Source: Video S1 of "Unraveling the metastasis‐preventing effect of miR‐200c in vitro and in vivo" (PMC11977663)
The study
The authors change miR-200c expression in two human breast cancer cell lines, MDA-MB 231 (inducible expression) and MCF7 (knockout), and test what this does to cell migration in several culture assays, alongside a mouse xenograft experiment.

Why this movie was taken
It is the unmodified MCF7 (wild-type) condition of the scratch assay, to be compared with miR-200c knockout MCF7 cells. MCF7 is an epithelial, Luminal A line that expresses miR-200c. A fully confluent layer was scratched, leaving a cell-free area. Nuclei are labelled with the live DNA dye siR-DNA (1 µm as printed in the caption, i.e. 1 µM; shown in red); nothing else is labelled. Single panel, confocal microscope, 10x objective, one frame per 5 min according to the methods. The caption gives 14 to 24 h after scratching; the file has 103 frames, somewhat fewer than 10 h at that rate would give, so exact frame times are uncertain. No clock or scale bar is visible in the frames supplied.

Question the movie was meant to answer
How do the cells at the scratch border and behind it behave over this period, and does the area they occupy change?

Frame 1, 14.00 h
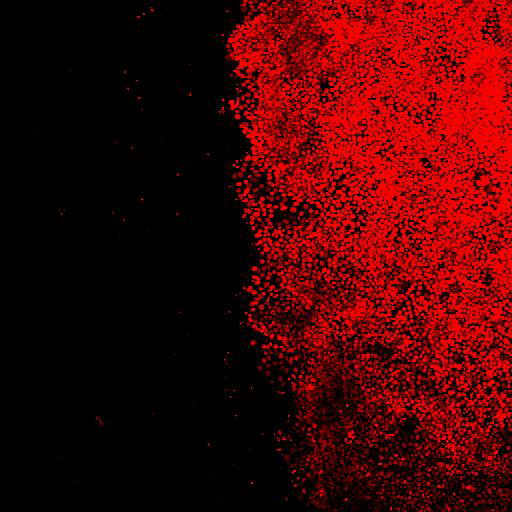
This is an epithelial sheet of MCF7 breast cancer cells facing ground cleared by the scratch. In such cells, E-cadherin junctions couple neighbours mechanically, and miR-200c is known to help preserve them by repressing ZEB1 and ZEB2, the transcription factors that silence E-cadherin. Scratching removes neighbours from one side of the border cells. In other epithelia, these cells then extend Rac-driven lamellipodia into the gap and pull followers along through their junctions. The movie sets the wild-type baseline: does a sheet with its miR-200c intact advance, hold or retract, and do cells behind the border move with it?

siR-DNA reports only nuclei, so lamellipodia and junctions are invisible and the true cell margin lies somewhat beyond the outermost nuclei. At 14 h the sheet is still cohesive: its border is uneven but continuous, with no clear stream of intact nuclei leaving it. The few specks in the gap are smaller than nuclei and are probably debris or dead-cell fragments. Nuclei are packed tightly deep in the sheet, perhaps partly piled up, and lie looser along stretches of the border, where cells have probably spread or been thinned by the scratch. Dimmer patches may reflect focus or dye uptake rather than missing cells. One frame cannot show movement.

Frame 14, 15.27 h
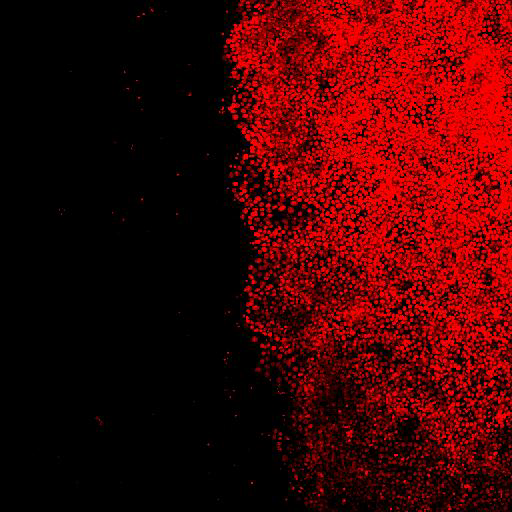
The sheet creeps into the gap as a graded whole, slowly. Over about 1.3 h border nuclei move forward by about 0.4 nuclear width on average, and by half or slightly more at the lobe and just above the lower corner, while the debris in the gap stays put, so this is not stage drift.

The followers come along. Nuclei three to six widths behind the border move as far as the front, those nine to twelve widths back about half as far, and beyond about sixteen the motion fades out. Border cells probably crawl on unseen lamellipodia and pull neighbours through junctions, although followers may crawl too, and pressure from the crowded interior could contribute. Deep cells, probably held by crowding and adhesion, keep their places.

One nucleus just off the lower shoulder behaves differently. It swings about two nuclear widths outward, then jumps back more than two widths between consecutive frames near 14.6 h. Its neighbours do nothing similar, so this is probably a rounded, loosely attached cell swaying on a tether rather than a spread border cell held back by junctions.

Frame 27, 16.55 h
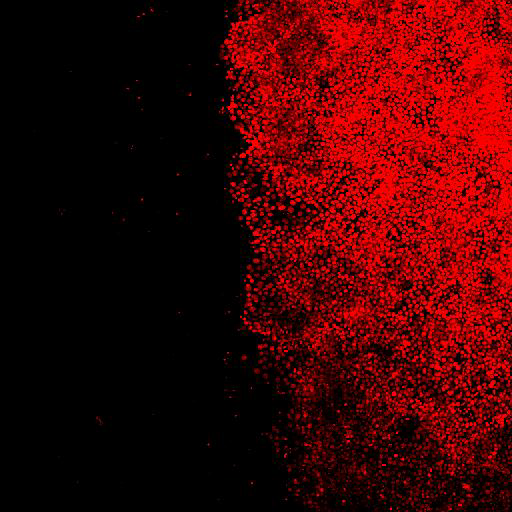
The sheet keeps creeping at nearly the same pace, and most of the border takes part. Bulge, lobe and the stretch between lobe and corner each gain about 0.35 to 0.45 nuclear width against fixed debris; only the corner gains less, about 0.2. The first forward step has therefore become sustained, sheet-wide migration, though a slow one.

Followers still share the motion, which falls steadily with depth and is small beyond about sixteen nuclear widths. That gradient fits pull passed back from a crawling front through junctions, but cells crawling more weakly with depth would look the same.

The loose nucleus at the lower shoulder now sits a few nuclear widths ahead of its neighbours, after wandering along the border and outward in repeated back-and-forth hops. This erratic path fits weak attachment to the dish better than directed crawling, though nuclei alone cannot show what holds it.

Behind the lobe the loose patch stays open although the nuclei around it drift outward. Its cells are probably carried along without closing up; unseen flattened cytoplasm may already cover the space.

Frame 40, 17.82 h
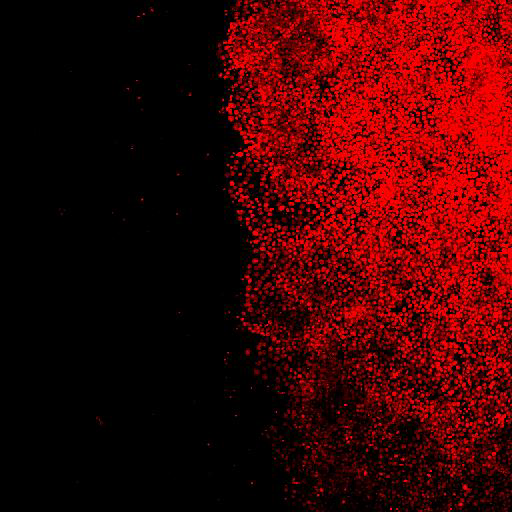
The sheet's creep continues but slows to about 0.3 nuclear width in this interval. The upper bulge leads with about half a width and the lobe gains about a third, while the stretch between lobe and corner gains only about 0.15. The notch stays open, moving forward with its flanks rather than being drawn shut. This fits crawling or spreading at the edge; in other work on MCF7 sheets, cells advance by lamellipodia without a bounding actomyosin cable (PMC4831833), though neither structure is labelled here.

Followers move with the front out to about twelve nuclear widths, each row a little less than the one ahead. Nuclei several rows behind the upper border look more separated, and this gradient means those cells are probably being spaced out, although dimmer signal exaggerates the gaps. The loose patch remains open.

The wandering shoulder nucleus goes no further into the gap. It lingers, then shifts about one nuclear width back toward the sheet, which fits a cell still tethered but poorly attached.

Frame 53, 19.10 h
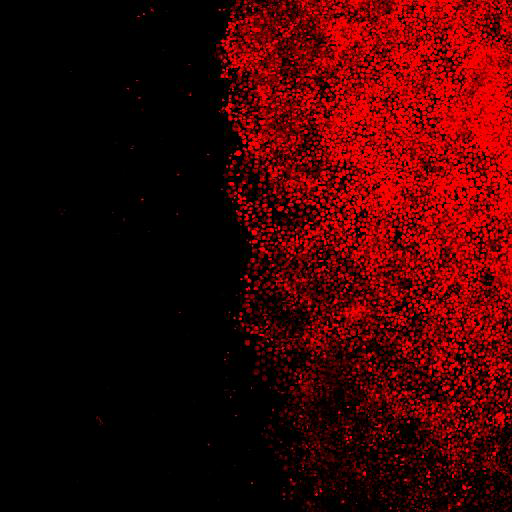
The sheet neither stalls nor retracts: it keeps creeping at about the same reduced pace. Border nuclei gain about a quarter of a nuclear width on average against fixed debris, with the lobe at a third and the corner leading at about 0.4. Each step is close to what the eye can resolve, but nearly every segment moves the same way, so border traction still outweighs adhesion to neighbours and substrate.

The followers' share becomes shallower. Displacement drops by about two thirds within nine to twelve nuclear widths of the border and is close to zero deeper, where the crowded interior keeps its arrangement. Rows therefore continue to move apart slightly. Nuclei also dim, more at the lower border than deep in the sheet, which makes dark gaps look larger than the displacement alone would.

The shoulder nucleus moves about two nuclear widths along the border toward the corner, with back-and-forth hops on the way and no net move into the gap. A weakly attached cell held near the edge still explains this best.

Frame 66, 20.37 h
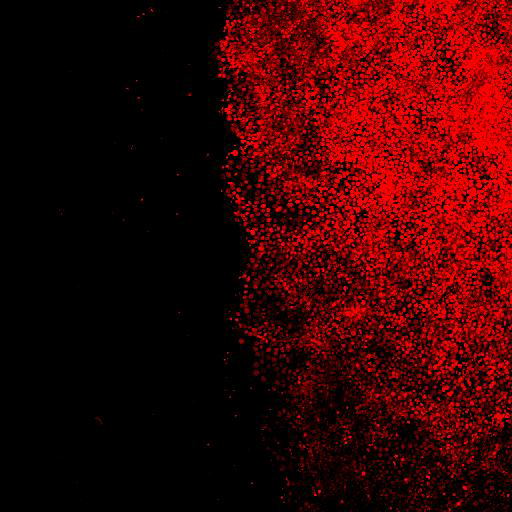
The sheet goes on creeping at an unchanged average pace, a little over a quarter of a nuclear width. The corner above the lower shoulder leads with about half a width, a conspicuous border nucleus beside the notch gains a little over that, and the upper bulge gains about a third; the stretch between lobe and corner and the lower shoulder lag at 0.1 to 0.2. Leadership therefore shifts among border segments while the sheet as a whole advances steadily, probably as protrusion and adhesion vary from cell to cell.

Followers up to about nine nuclear widths behind still cover most of the front's distance, and a weak share reaches about sixteen. The crowded interior beyond that keeps its place, so the pull recruits a border belt but not the whole sheet.

The shoulder nucleus hops back and forth and ends about one nuclear width further out, still close to the border. Dimmer nuclei in the lower sheet probably reflect focus or dye loss, since the cells that can be followed there move forward rather than withdraw.

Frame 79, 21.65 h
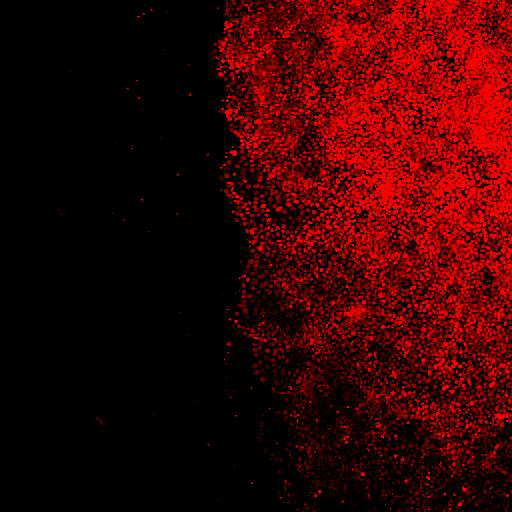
The sheet still advances, at slightly under a quarter of a nuclear width in this interval, with the lobe and the border below it gaining about 0.3 and the corner least. The slowdown since the first hours is gradual, with no clear stop.

Followers within about nine nuclear widths keep most of the front's pace and deep cells none. Deep nuclei shift by about a fifth of a nuclear width in no shared direction, near the limit of measurement. Crowded cells there may jostle locally, but they do not flow toward the border.

The wandering shoulder nucleus makes its largest excursion. Between two consecutive frames just before 21 h it jumps about two nuclear widths into the gap, then hovers there, and no neighbour follows. Other border nuclei typically move less than a tenth of a width per frame. A jump so fast is hard to explain by crawling; a rounded cell swinging on a remaining attachment, perhaps with medium movement, is more likely. Its nucleus stays round and whole, so nothing here shows death.

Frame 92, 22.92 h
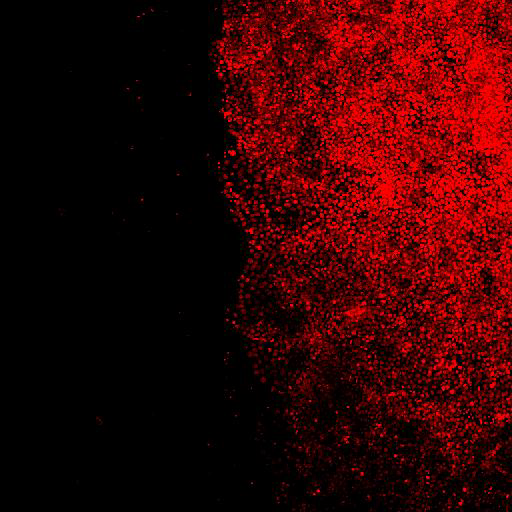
The sheet makes another small advance, about a quarter of a nuclear width, shared by most of the border: the corner gains about a third, and the bulge, notch flank and lobe about a quarter each. The lower shoulder now hardly moves. The driving force therefore still acts along much of the edge rather than at one leading group.

The moving belt has narrowed. Followers three to six nuclear widths back cover about half the front's distance, and beyond about nine they barely move, so the front rows are being spaced out. The sparse zone behind the corner fits this, although dim nuclei there hide some cells. Deep clusters keep their places, consistent with crowding and adhesive restraint.

The wandering shoulder nucleus comes back. From its far point it returns about four nuclear widths toward the sheet, with one jump of two widths near 22.3 h, and by 22.9 h it lies against the border nuclei. Such a return argues against escape and for a cell that kept an attachment, though contact with the border makes its identity briefly less certain.

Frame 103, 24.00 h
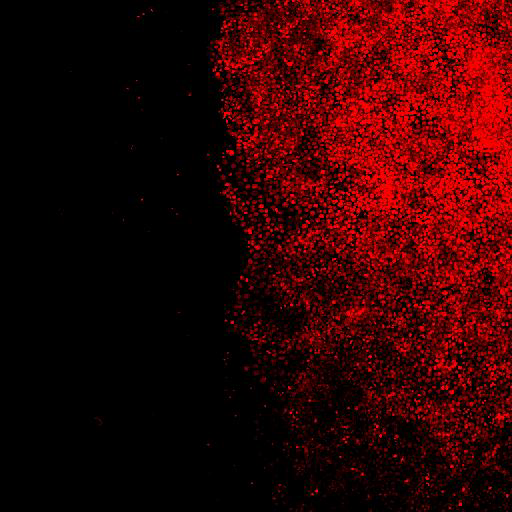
The sheet ends the recording cohesive, still creeping and far from closing the gap. Over this last interval the bulge and lobe gain about a third of a nuclear width each, the corner about 0.2, and the lower shoulder essentially nothing. A conspicuous nucleus beside the notch moves about 0.4 width forward. No stream of cells has left the border.

Followers out to about sixteen nuclear widths again share the motion weakly, while the deep sheet adds almost nothing. Faint nuclei are discernible within dark patches, so such patches are not all empty of cells.

The wandering nucleus separates from the border again soon after 22.9 h and hops about three nuclear widths along it, ending about one width off the other nuclei. It remains a single round nucleus and neither joins the sheet firmly nor escapes.

Over these 10 h, the occupied area therefore expands only slightly. Junctions probably couple the border to its followers, while crowding and adhesion keep the interior in place. Preserved E-cadherin would fit miR-200c's known role, but only the knockout comparison can test that link.

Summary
This MCF7 epithelium responds to open space with a slow, cohesive creep that declines gradually. Against fixed debris, border nuclei move about 0.4 nuclear width per 1.3 h at first and about a quarter from 17.8 h onward, with no real stall or retraction. The outline ends a little over three nuclear widths ahead at the upper bulge and corner, about two and a half at the lobe, but only about one between lobe and corner and at the lower shoulder. Followers move too: summed over the movie, nuclei three to six widths back cover about 85% of the border's distance, those nine to twelve back about 40%, and beyond about twenty almost none. Border cells probably crawl on lamellipodia, as MCF7 sheets do in other work (PMC4831833), and pull followers through junctions, while crowding holds the interior. In other work miR-200 represses ZEB1 and ZEB2 and so preserves E-cadherin (PMC4198932); this movie shows none of these molecules.

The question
The movie answers most of it. The border advances together, the rows behind it follow in a graded belt, deep cells stay put, and the occupied area grows by about 4 to 5% of the readable sheet without closing the gap. Nuclei underestimate the true margin, and the lower sheet loses about half its signal, so its outline is unreliable. Proliferation and spreading cannot be separated from crawling. In the companion knockout movie, border nuclei move about 1.4 times as far and the motion reaches much deeper into the sheet. With one field each and different packing, that is suggestive only; this movie is a baseline and cannot reveal what miR-200c contributes.

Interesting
First, the moving belt is about twelve to sixteen nuclei deep, and displacement falls steadily through it. This could be the distance over which junctions transmit pull, or the depth to which crowding has relaxed enough for cells to crawl. High confidence in the gradient, low in the cause. Traction and stress mapping, then cutting the border by laser, would tell whether followers stop when the front is removed.

Second, front rows outrun those behind, so the belt should thin. Fewer nuclei are counted a few rows back by 24 h, but the dye also dims; moderate confidence. Confocal stacks with membrane and E-cadherin labels would test it. Unstained controls matter, because SiR-DNA causes DNA damage responses and G2 arrest in other human cells well below 1 µM (PMC5962532), which could limit division here.

Third, one nucleus off the lower shoulder hops back and forth, reaching furthest into the gap around 21 to 22 h and returning by 22.9 h, with single-frame jumps of up to about two nuclear widths. It is probably a rounded, poorly attached cell on a tether rather than a migrating scout; moderate confidence. Mosaic membrane labelling and a caspase reporter, in wild-type and knockout sheets, would distinguish tether, brief detachment and death.

